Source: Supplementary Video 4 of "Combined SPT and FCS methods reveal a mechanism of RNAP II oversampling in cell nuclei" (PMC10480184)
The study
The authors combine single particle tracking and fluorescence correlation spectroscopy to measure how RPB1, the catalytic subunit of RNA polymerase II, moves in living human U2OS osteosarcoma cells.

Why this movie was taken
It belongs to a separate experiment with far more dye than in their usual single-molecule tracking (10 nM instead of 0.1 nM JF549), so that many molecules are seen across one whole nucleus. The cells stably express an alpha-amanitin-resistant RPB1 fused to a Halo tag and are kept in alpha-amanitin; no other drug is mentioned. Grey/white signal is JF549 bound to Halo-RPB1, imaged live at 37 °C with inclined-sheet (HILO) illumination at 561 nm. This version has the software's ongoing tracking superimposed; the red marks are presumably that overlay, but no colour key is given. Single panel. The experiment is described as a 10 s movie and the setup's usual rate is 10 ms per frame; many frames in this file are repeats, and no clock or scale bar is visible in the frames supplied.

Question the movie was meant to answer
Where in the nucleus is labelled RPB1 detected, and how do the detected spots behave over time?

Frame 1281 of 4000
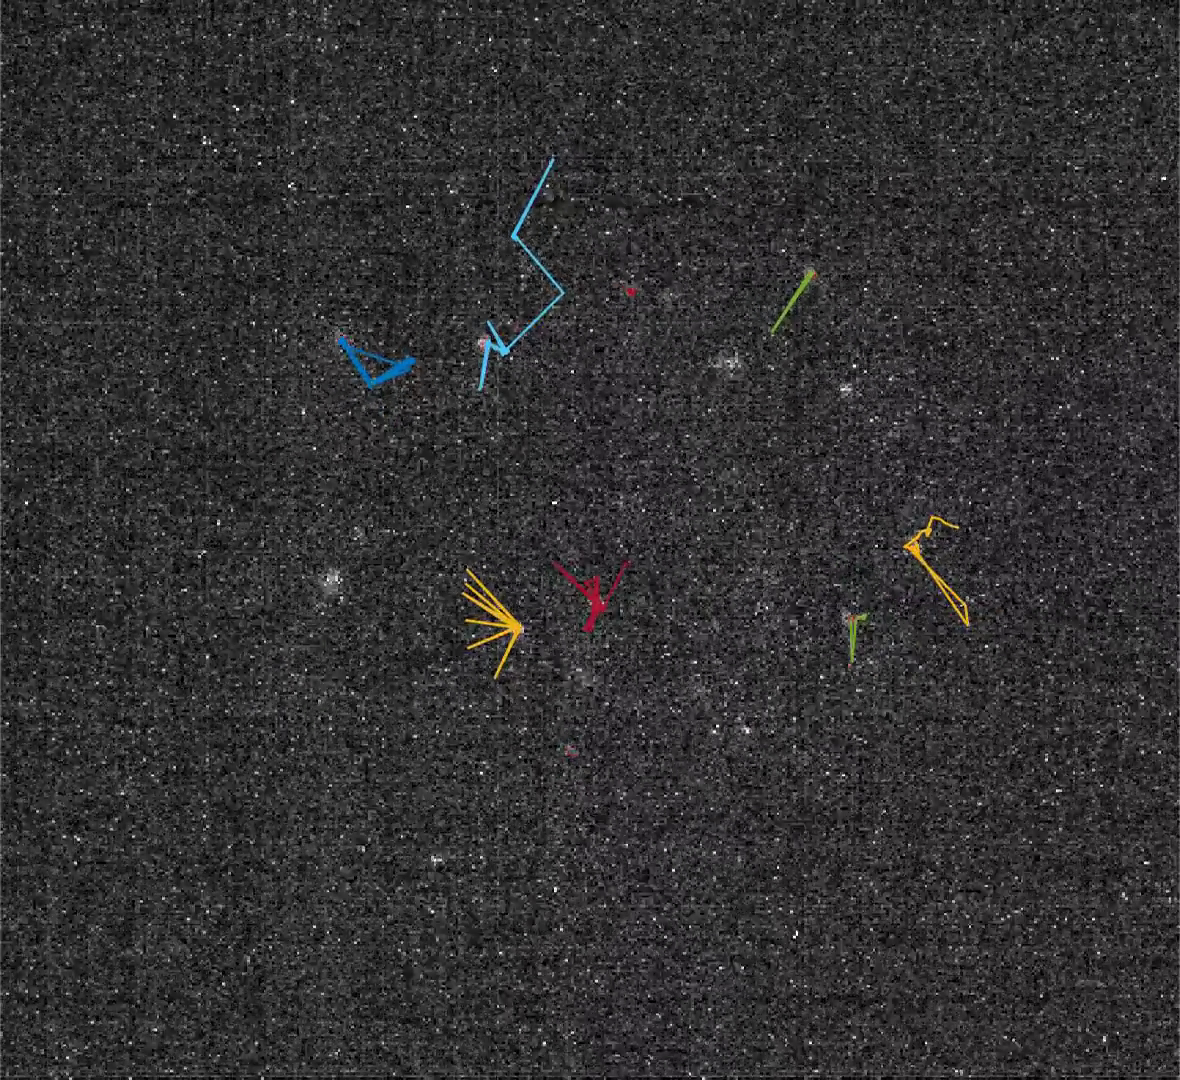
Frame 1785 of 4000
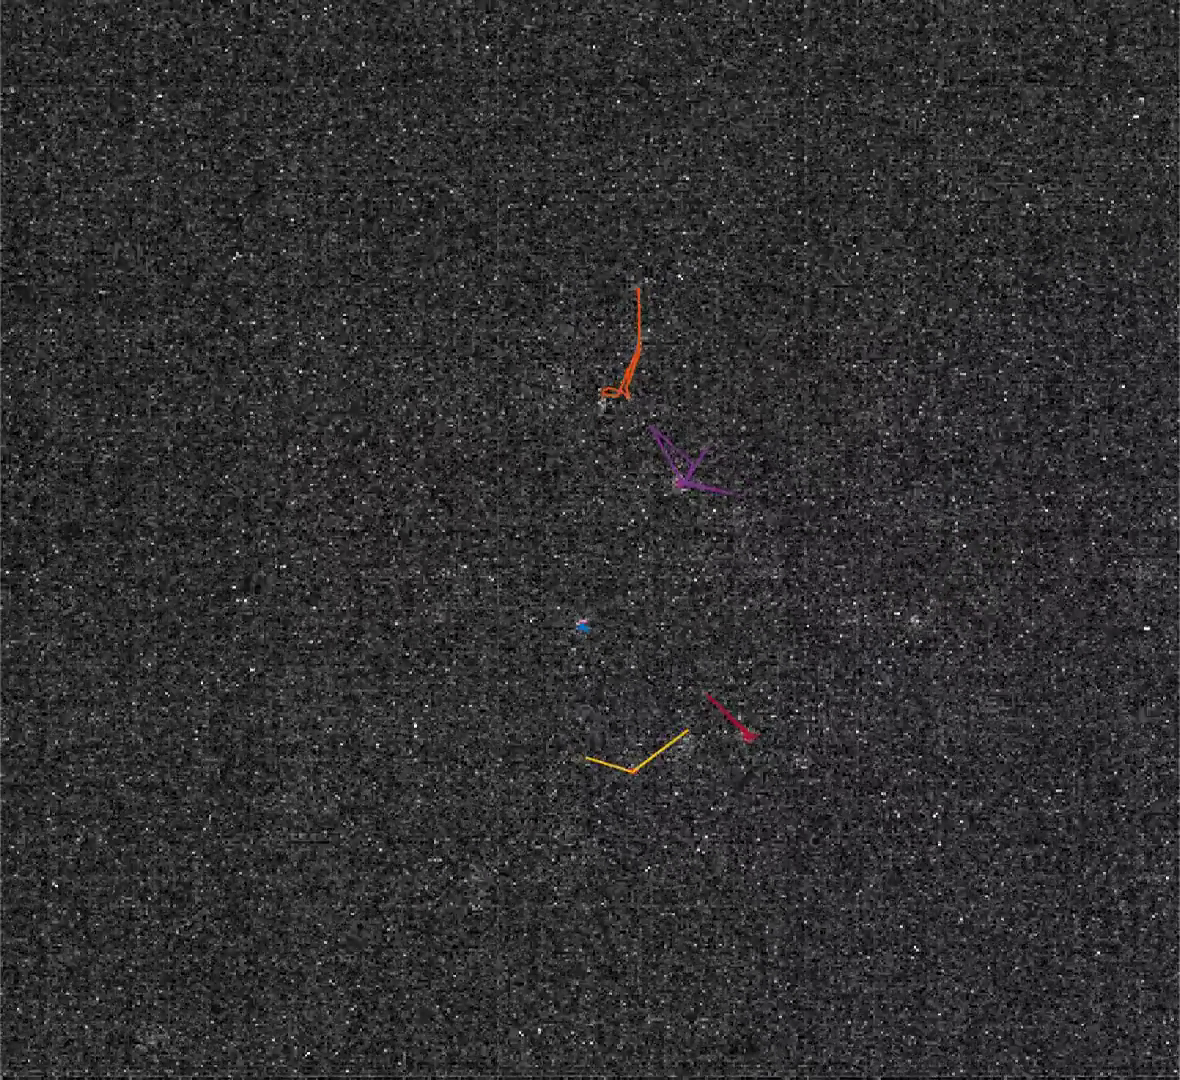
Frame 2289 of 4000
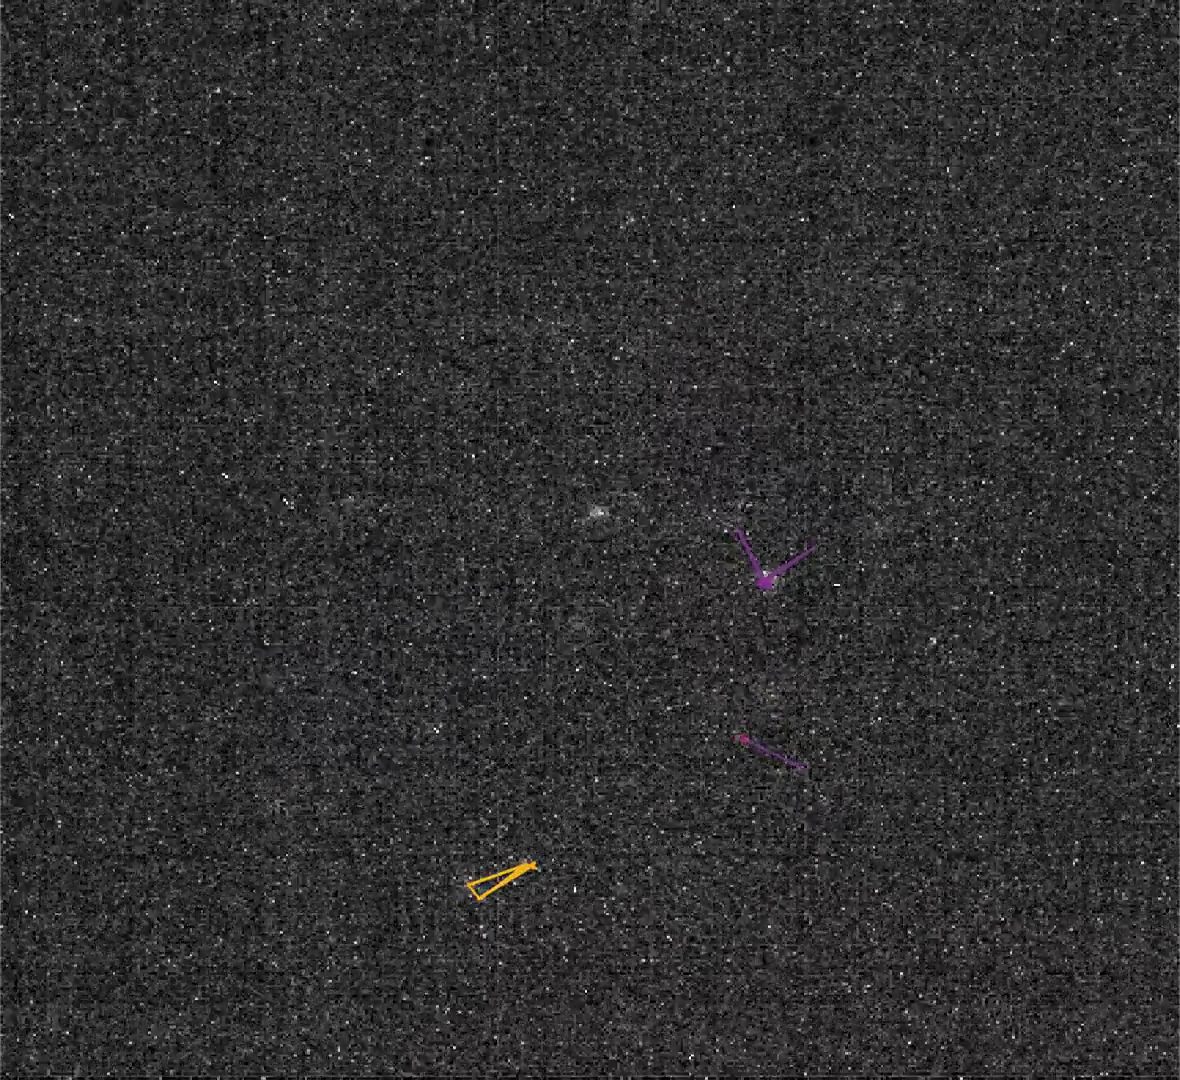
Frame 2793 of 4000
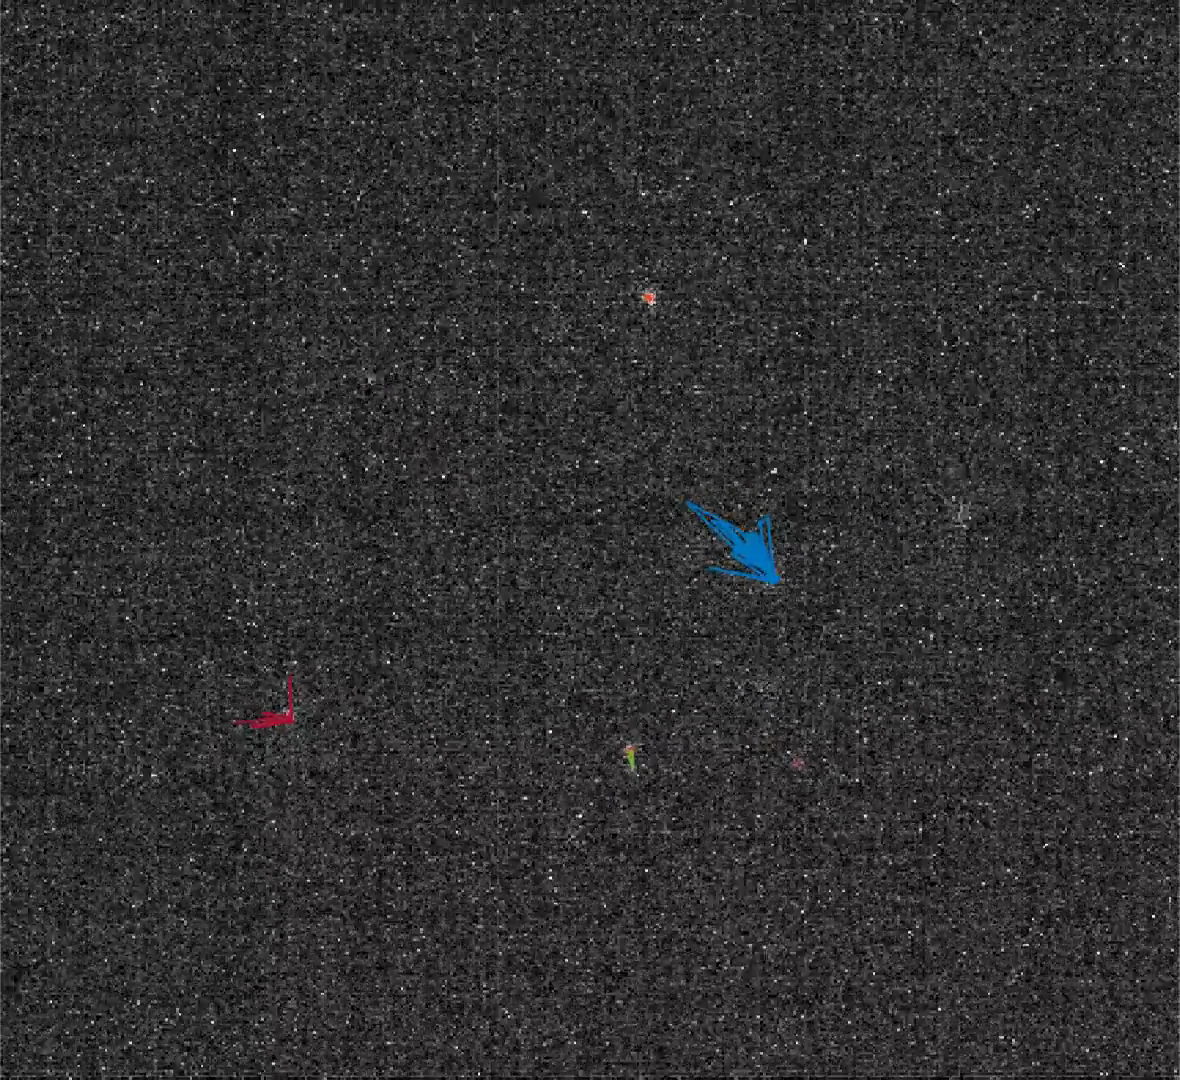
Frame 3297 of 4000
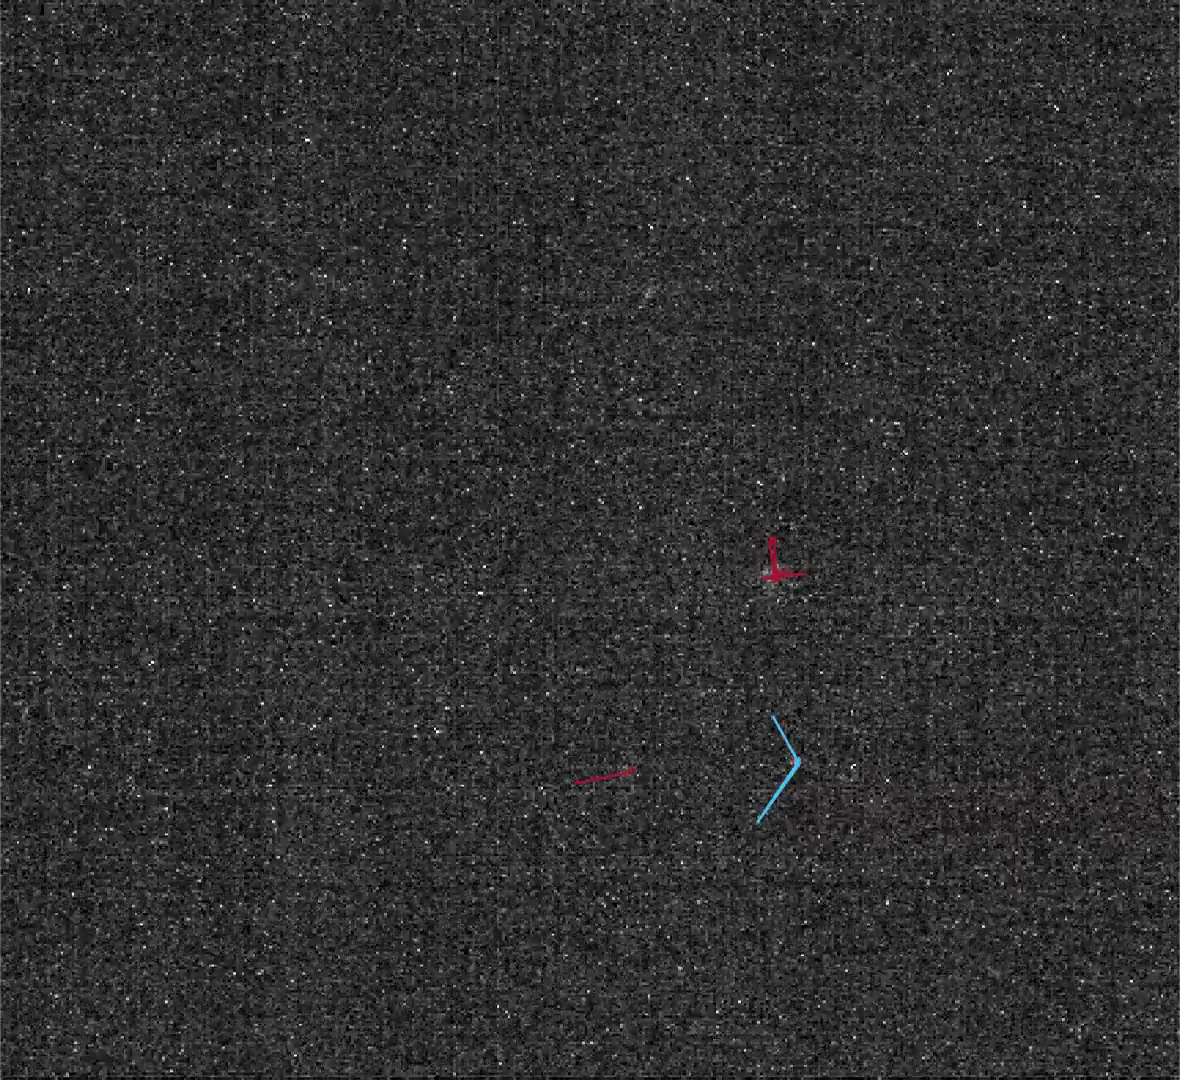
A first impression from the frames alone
The same upper-nucleus locus appears to be occupied, go dark and be reoccupied by RPB1. Seen: a bright compact RPB1 spot in frames 1939-2168 and another in frames 2793-3080 lie at the same place to within about a spot width. No clear spot is visible there in the sampled frames 2282-2510, and at 2624 only the lower point carries a track. Tracks in 1483-1785 already run between this neighbourhood and the lower point, and similar links appear at 1027-1141. The notes treated these as separate episodes, and the early tracks may lie about one spot width to the side. Inference: one chromatin locus could capture polymerases in turn, as a promoter or enhancer in a burst would. One dye with a long dark state would look the same. Few labelled molecules remain by then, so chance coincidence is less likely than at the start.

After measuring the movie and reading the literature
A polymerase spot goes dark, then relights
In one living nucleus a nearly stationary spot of labelled RNA polymerase II shines, disappears for about a second and reappears at the same place; one blinking dye could explain this as well as a second polymerase landing there, and the movie cannot tell them apart.

The tests that would settle the cause were not possible: no immobile H2B-Halo control, no two-colour label and no RNA marker exist here. What follows is one site, two lit episodes and one dark gap in one cell.

Polymerases bound to DNA should appear as nearly still points of light, and a busy promoter might be occupied by one after another. The first reader proposed such a site in the upper nucleus. I checked it in Movie 4 and in Movie 3, the same acquisition without the track overlay.

The central observation holds. Point A2 is lit from about frame 1935 to 2250, absent to about 2745, and lit again to about 3325. In uncovered pixels the signal is at background in the gap and comparable, though uneven, in the two episodes. In Movie 3 the episodes' mean positions differ by about 10-21 nm, with no detection between. The last part of episode two is displaced by about 55 nm, similar to the drift of continuously visible spots.

The extension back to frame 1483 fails. Those tracks come from a dimmer neighbour, A1, about 250-400 nm to the left, lit while A2 was dark. The lower point is a third, intermittent spot. I read the lines between them as tracker jumps, which the authors warn about.

Is it re-occupancy? The data cannot say. Returns are common in this cell: 10 of 31 late long onsets fall within 80 nm of an earlier episode, against 0.2 expected. They are not independent, some may be flicker, and a stricter version failed to run. A2's gap of 94 frames is not exceptional; 9 of 25 returns had gaps of 90 or more. Blinking of a bound dye gives this pattern, and so does a sticky locus. Against blinking, the related PA-JF549 has shorter off-times than PS-CFP2, and the one bound molecule in Movie 2 shows no long gap in the frames I viewed. I put blinking near 60% and successive polymerases near 27%.

The paper already states that spots appear and disappear and that some regions are visited more often, plots the summed detections in Fig. 6C, and calls it oversampling. It gives no single-site timing and, in passages I read, no blinking control. Earlier work on polymerase clusters used pair-correlation analysis and a marked gene for this reason.

What is worth keeping is a caution limited to this acquisition: many later detections return to points already lit, so its 'frequently visited' map needs an immobile-dye control before it is read as polymerase traffic.

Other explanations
1. Different RPB1 molecules captured in turn by one locus: about 27%. For: same place, empty gap, returns elsewhere, long gap. Against: nothing shows two molecules; no gene or RNA marker. Untested.
2. One bound molecule leaving and re-entering focus: about 7%. For: gradual decline and a displaced tail in Movie 3 frames 625-660. Against: no signal left in the gap. Depth was not measured.
3. Two molecules bound throughout, one recovering from darkness after the other went dark: about 5%. Not separable here.
4. Chance landing: below 1%. About 21 long onsets after frame 449 over about 207 µm2 give about 0.002 within 80 nm of a chosen point, assuming uniform landing; the site was picked because it looked repeated, so the figure is optimistic.
5. Overlay, hot pixel or repeated frames: rejected. The spot is PSF-sized, wanders, appears in Movie 3 without overlay, and sampled consecutive kept frames all differ.
Open point at the start: A1 fades as A2 lights (both near frame 1925-1935), so a hop of about 250 nm by one molecule is possible; A1's later flicker argues against it without excluding it.

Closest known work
PMC10480184 (source; opened in part): same cell and the same general claim of repeatedly visited regions. Left over: the timing and position match at one site, and the count of returns.
PMC4929003 (opened, passages), nearest independent result: detections of live Dendra2-Pol II at one place over time, lifetime about 8 s, separated from blinking by pair-correlation, and related to the beta-actin locus. Differs: many molecules per cluster, a blinking control and a gene marker, all missing here.
PMC7536177 (opened, passages): blinking cycles of several seconds among four labels including PA-JF549. The long tail quoted (8% of off-times 200 to about 9000 frames) is PS-CFP2; PA-JF549 off-times are about twofold shorter. Purified dye on bilayers, not JF549 on Halo in cells.
PMC4095940 (opened, passages): P-TEFb oversamples its surroundings; search geometry rather than relighting at a point.
PMC4974459 (abstract only): convoys of polymerases at one HIV-1 promoter. PMC5080603 and PMC5943247 (abstracts only): transient Pol II clusters.
No new biology remains that the data establish.

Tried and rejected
Gaussian fits in the main movie gave unequal amplitudes for the episodes (48.5 at 1935-1990; 20-64 in masked windows of 2745-3180; 35.5 at 3185-3330, nearly unmasked) and widths of 5-12 px; most lit windows had under half of the pixels free near the spot, so I did not use them, but they do not support equal brightness either. The 1500-1800 fit was pulled by the track. Movie 3 amplitudes were not used for brightness: it appears to be a reconstruction. One locus for A1 and A2 was rejected on position and on A2 being dark while A1 was lit. The stricter silent-gap test and the Movie 2 blink trace failed for memory; the automatic Movie 2 trace followed noise pixels. By eye Movie 2's spot is present in sampled frames 1-180 and gone at 201, so it shows no second-long gap and return in about 200 frames; sampling every 20 frames would miss short ones. The 10 of 31 count allows a gap as short as 12 Movie 3 frames and can include flicker of dim spots. Only every 7th main frame and every 2nd Movie 3 frame were available.

